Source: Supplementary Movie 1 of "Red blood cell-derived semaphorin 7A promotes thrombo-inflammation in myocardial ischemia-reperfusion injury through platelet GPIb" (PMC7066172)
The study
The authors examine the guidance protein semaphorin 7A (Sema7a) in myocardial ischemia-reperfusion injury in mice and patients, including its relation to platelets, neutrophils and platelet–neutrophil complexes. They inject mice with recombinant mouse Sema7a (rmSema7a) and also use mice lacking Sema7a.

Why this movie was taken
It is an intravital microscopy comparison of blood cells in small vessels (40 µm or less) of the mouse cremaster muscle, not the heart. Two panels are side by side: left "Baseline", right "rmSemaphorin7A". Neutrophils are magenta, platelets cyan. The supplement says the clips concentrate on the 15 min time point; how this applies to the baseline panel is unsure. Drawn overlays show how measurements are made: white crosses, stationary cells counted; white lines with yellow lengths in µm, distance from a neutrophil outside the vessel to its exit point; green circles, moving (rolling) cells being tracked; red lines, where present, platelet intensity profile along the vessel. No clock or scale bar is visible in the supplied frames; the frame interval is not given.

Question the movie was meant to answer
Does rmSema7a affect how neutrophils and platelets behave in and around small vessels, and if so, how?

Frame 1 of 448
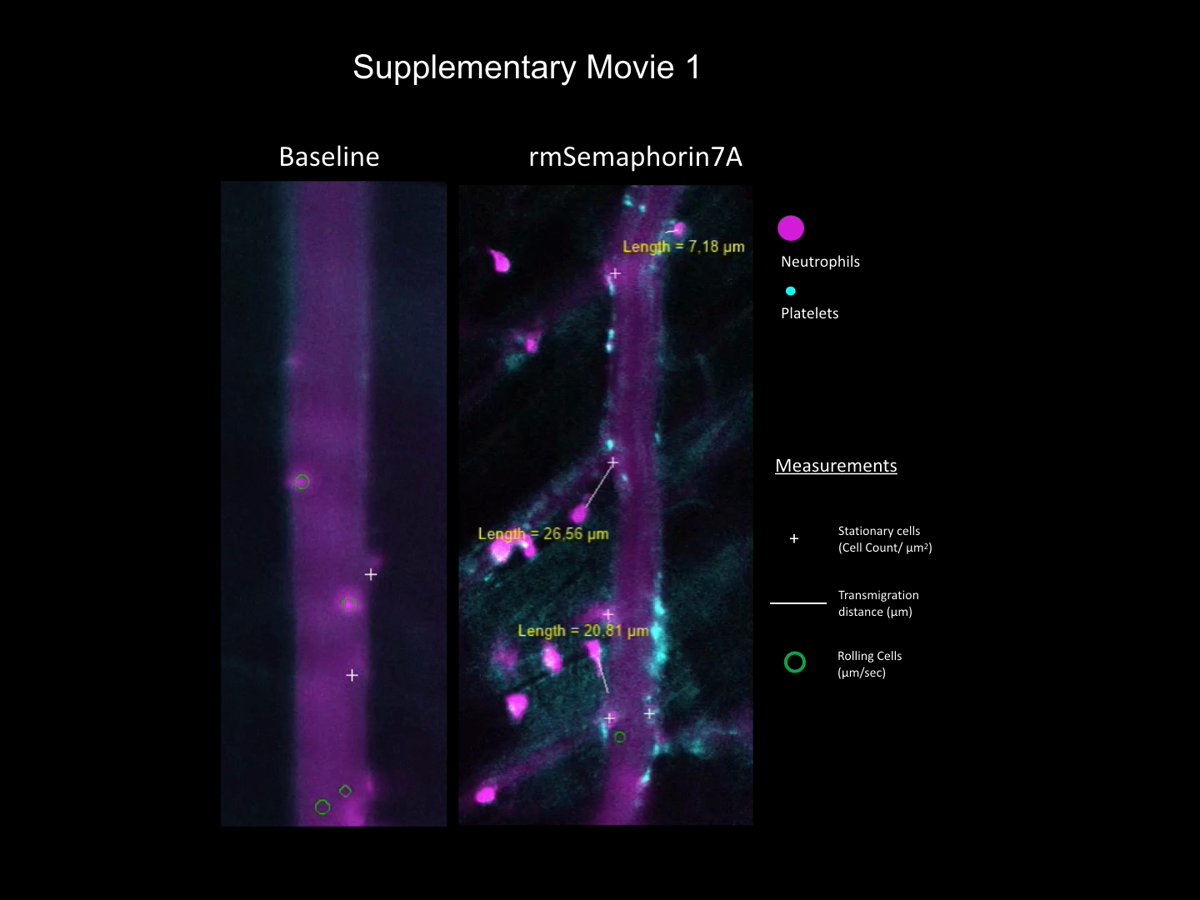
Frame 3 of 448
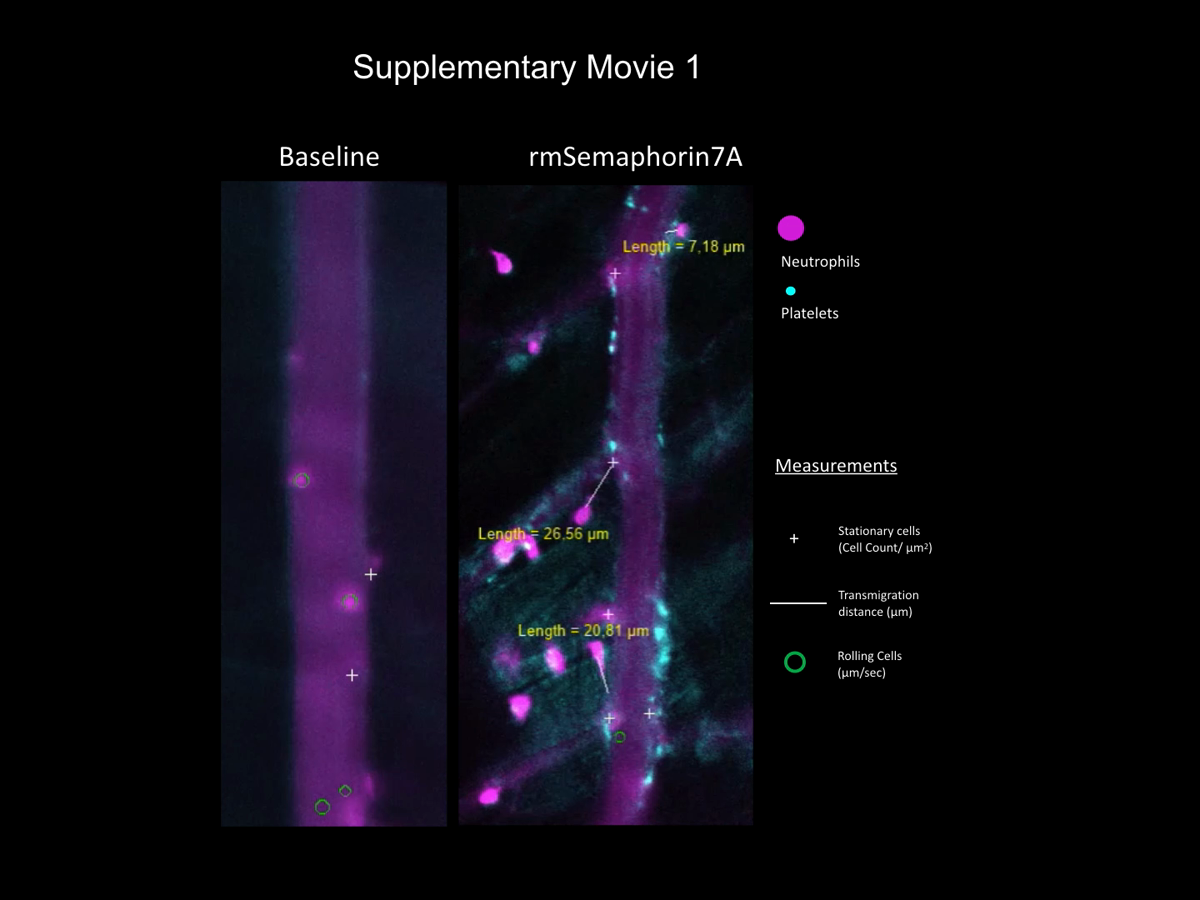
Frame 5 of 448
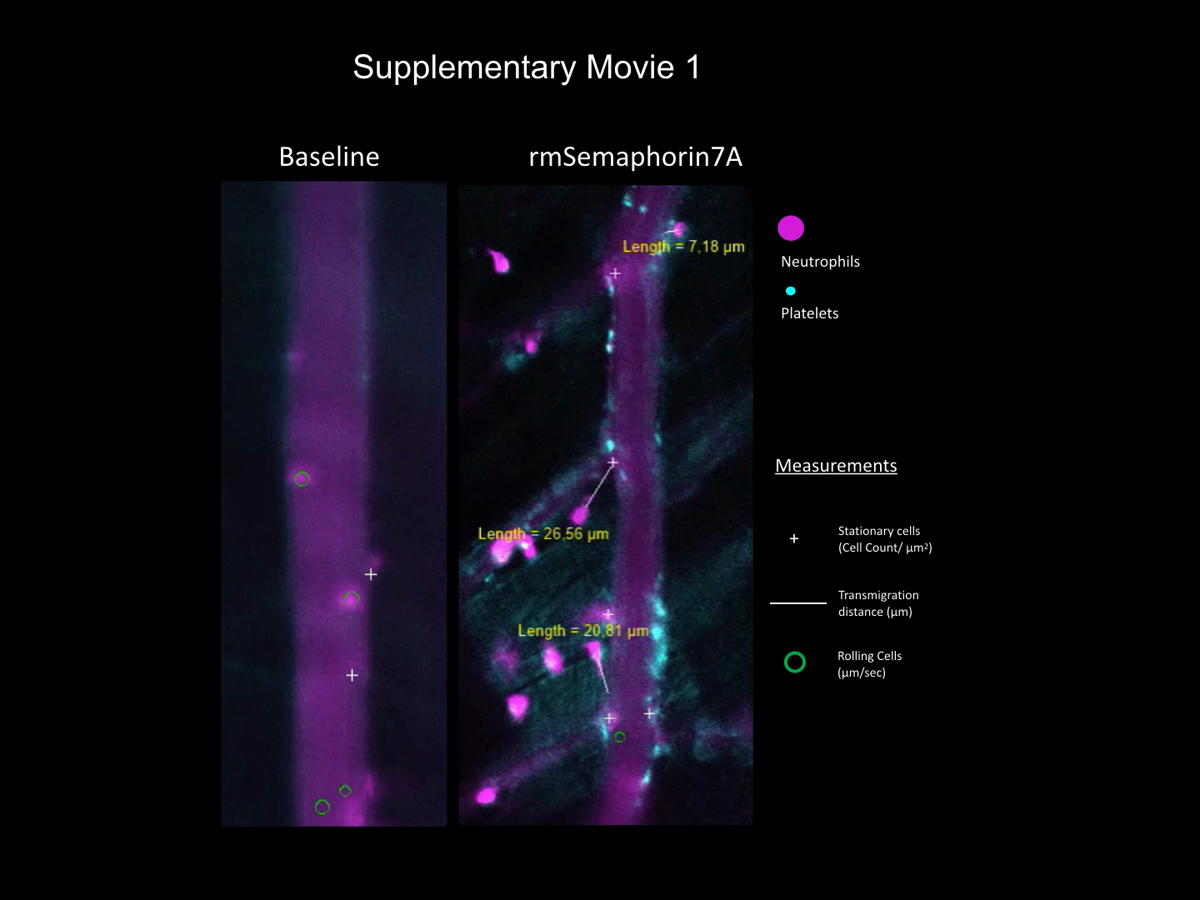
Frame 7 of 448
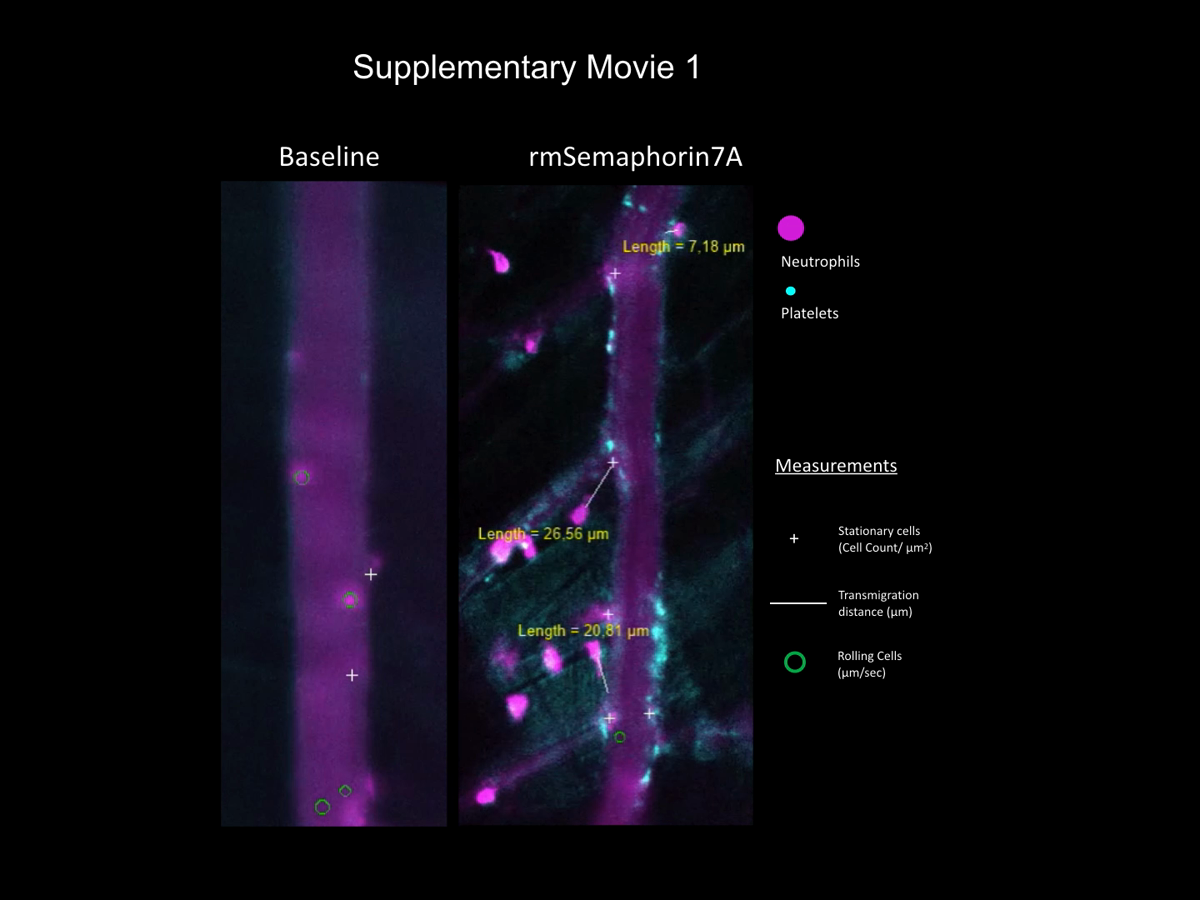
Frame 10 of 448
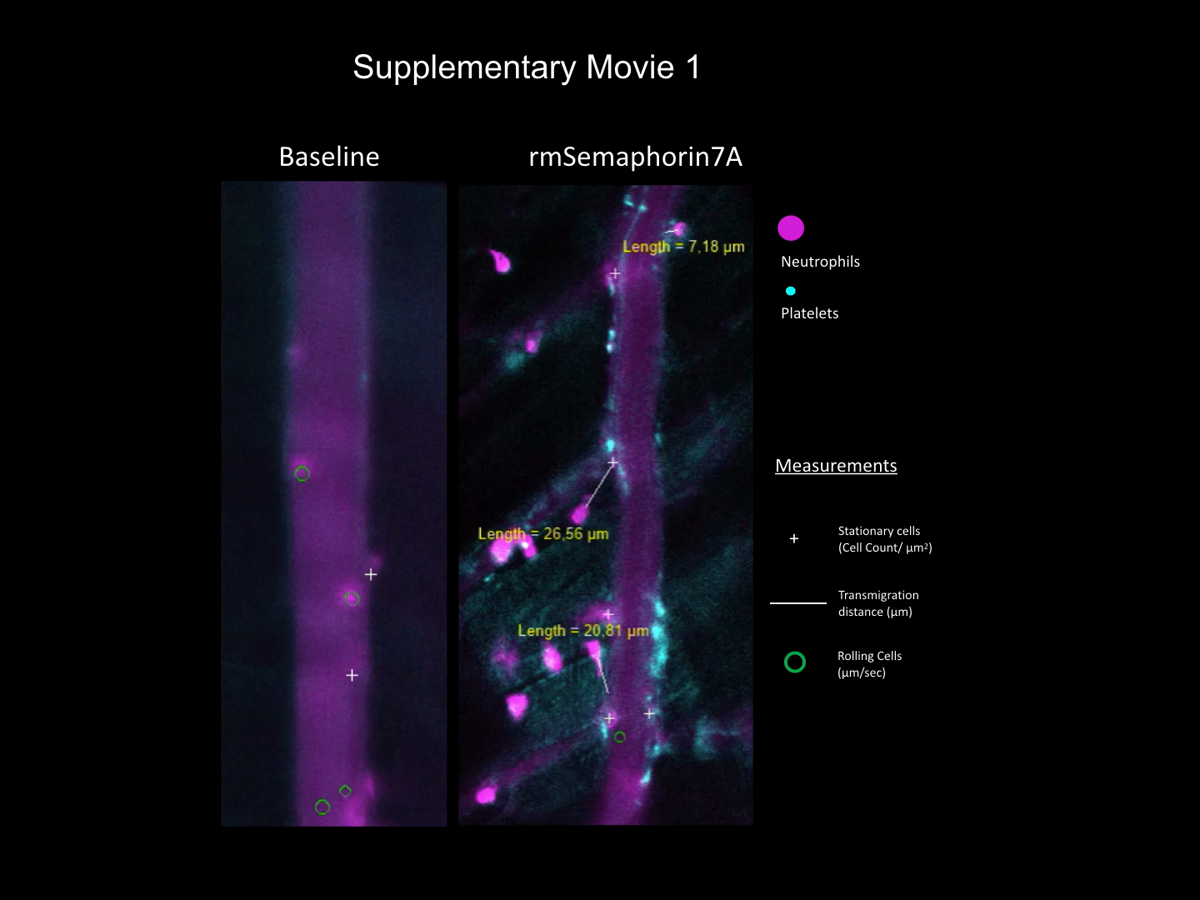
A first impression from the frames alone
Platelet deposits and stationary marks gather at, or just downstream of, side-branch mouths. Seen in frames: given the direction in which the rollers move, the side vessels appear to join as tributaries. Four of the five stationary marks sit at or near branch mouths. The dense patch on one wall begins just downstream of the branch on that side, and the row of discrete clusters on the other wall begins at the middle branch mouth. The travelling platelet spot also catches at this mouth. Established knowledge: confluences create low-shear and disturbed-flow zones that favour adhesion. Inference: geometry may decide where an rmSema7a-associated response appears. The baseline field shows almost no branching, so vessel geometry could confound the comparison.

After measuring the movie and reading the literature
Platelets near vein junctions: barely beyond chance
In one mouse muscle venule after semaphorin 7A injection, platelet clumps lie near four of five side-vessel inlets, but only 7 of 16 clumps are there, which is barely more than chance would give, and no matched vessel exists to test whether junctions or the protein decide where they settle.

After rmSema7a the imaged cremaster venule carries patches of platelets along both walls, and side vessels meet it. The first reader proposed that these patches and the marked stationary neutrophils gather at, or just past, the side-vessel mouths. The test that would settle this, a set of branched venules with and without rmSema7a and with flow mapped, cannot be run: there is one treated vessel and no other movie.

The tests that can be run give little. Deposits occur at 4 of 5 mouths, but only 7 of 16 deposits are near one. Sliding the pattern along the vessel gives p 0.079, and moving the mouth positions by a few micrometres gives p 0.08-0.58. Assigning mouths to the wrong wall catches 7 of 16 as well. Left-wall platelet signal is enriched (p 0.04), right-wall signal is not. Four of five crosses fall in the window (p 0.084), but two of those four have weak neutrophil signal, and the clear ones give 2 of 3. Both baseline crosses sit at no conspicuous branch. The large right patch begins about one vessel diameter past its branch. A capillary missed in the stills shoots platelets into the right wall at frames 61-64, and the wall there is bare.

The plumbing is as supposed, as far as it can be read. Platelets in the mid-left vessel travel inward; moving texture points inward clearly in 2 of 4 conspicuous side vessels, weakly in a third, and is undecided in the fourth. One travelling platelet lodges at the mid-left mouth, after first stalling about 15 um upstream.

I read this as ordinary patchy adhesion, with a confluence bias about as likely as chance. The bias itself would be no surprise: modelled shear is lowest at mergers and in venules, and leukocytes stick just beyond capillary-to-venule transitions. Shear, cause, and any part played by rmSema7a in choosing the site are untested here.

The confound warning is fair for the illustrated pair. The left vessel has no conspicuous branch and a softer platelet channel, so the two panels cannot separate rmSema7a from anatomy. It does not reach the paper's pooled comparison, which reports more platelet sedimentation and stationary neutrophils but no branching. Supplementary Fig. 6c shows the same treated field without remarking on location, and labels an apparently matching left field as Fc control where the movie says Baseline.

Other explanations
(a) Chance: clumpy deposits in a short vessel with five mouths. About 0.4. For: shift p mostly 0.05-0.6, wrong-wall control equal. Against: 4 of 5 mouths occupied, 4 of 5 crosses on the downstream side.
(b) Local endothelial or tissue state, such as preparation injury or seeding by adherent neutrophils. About 0.15. For: the dense patch lies level with the extravascular neutrophil cluster, though on the opposite wall. Against: no marker, untested.
(c) Annotation or focus bias: hand-placed crosses, one doubling as an exit point, two weak in neutrophil signal. About 0.05 as main cause; contributes to the crosses.
(d) rmSema7a acting specifically at confluences: under 0.05; no branched control.

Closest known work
Nearest: PMC6008471 (passages read): leukocytes in vivo appear preferentially stuck just after capillary-to-venule transitions or expansions, and in channels wall adhesion peaks just after the expansion. Same: position just past small vessels entering venules. Differs: leukocytes, pial vessels and devices, no Sema7a. Left as new: only that platelet deposits in one rmSema7a-treated cremaster venule may follow this, at borderline strength.
PMC6503071 (passages read): modelled shear lowest in venules and at mergers; cites Kim and Sarelius 2003 for shear gradients near convergences in vivo (not opened). Same: proposed mechanism. Differs: no adhesion measured.
PMC7928530 (passages read): modelled tumour cells adhere more at microvascular bifurcations. Differs: cell type, model.
PMC11356079 (search abstract only): clotting in bifurcating microchannels.

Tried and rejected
One-frame cross-correlation for branch flow peaked at zero lag almost everywhere; replaced by summed asymmetry with a frame-shuffle null and individual platelets. Automatic wall trace failed at mouths and took in yellow text; replaced by a hand-placed line with overlays masked. Baseline as a null for siting: rejected, since only 3 static objects pass the threshold that finds 26 in the treated field (overlays masked), its platelet channel is softer, and it has no conspicuous branch. Cluster growth at mouths as evidence: dropped, since signal fluctuates (86, 110, 81, 116 at mid-left) and background drifts from 50 to 38. Restricting to clear neutrophil crosses and moving mouths both weakened the finding.

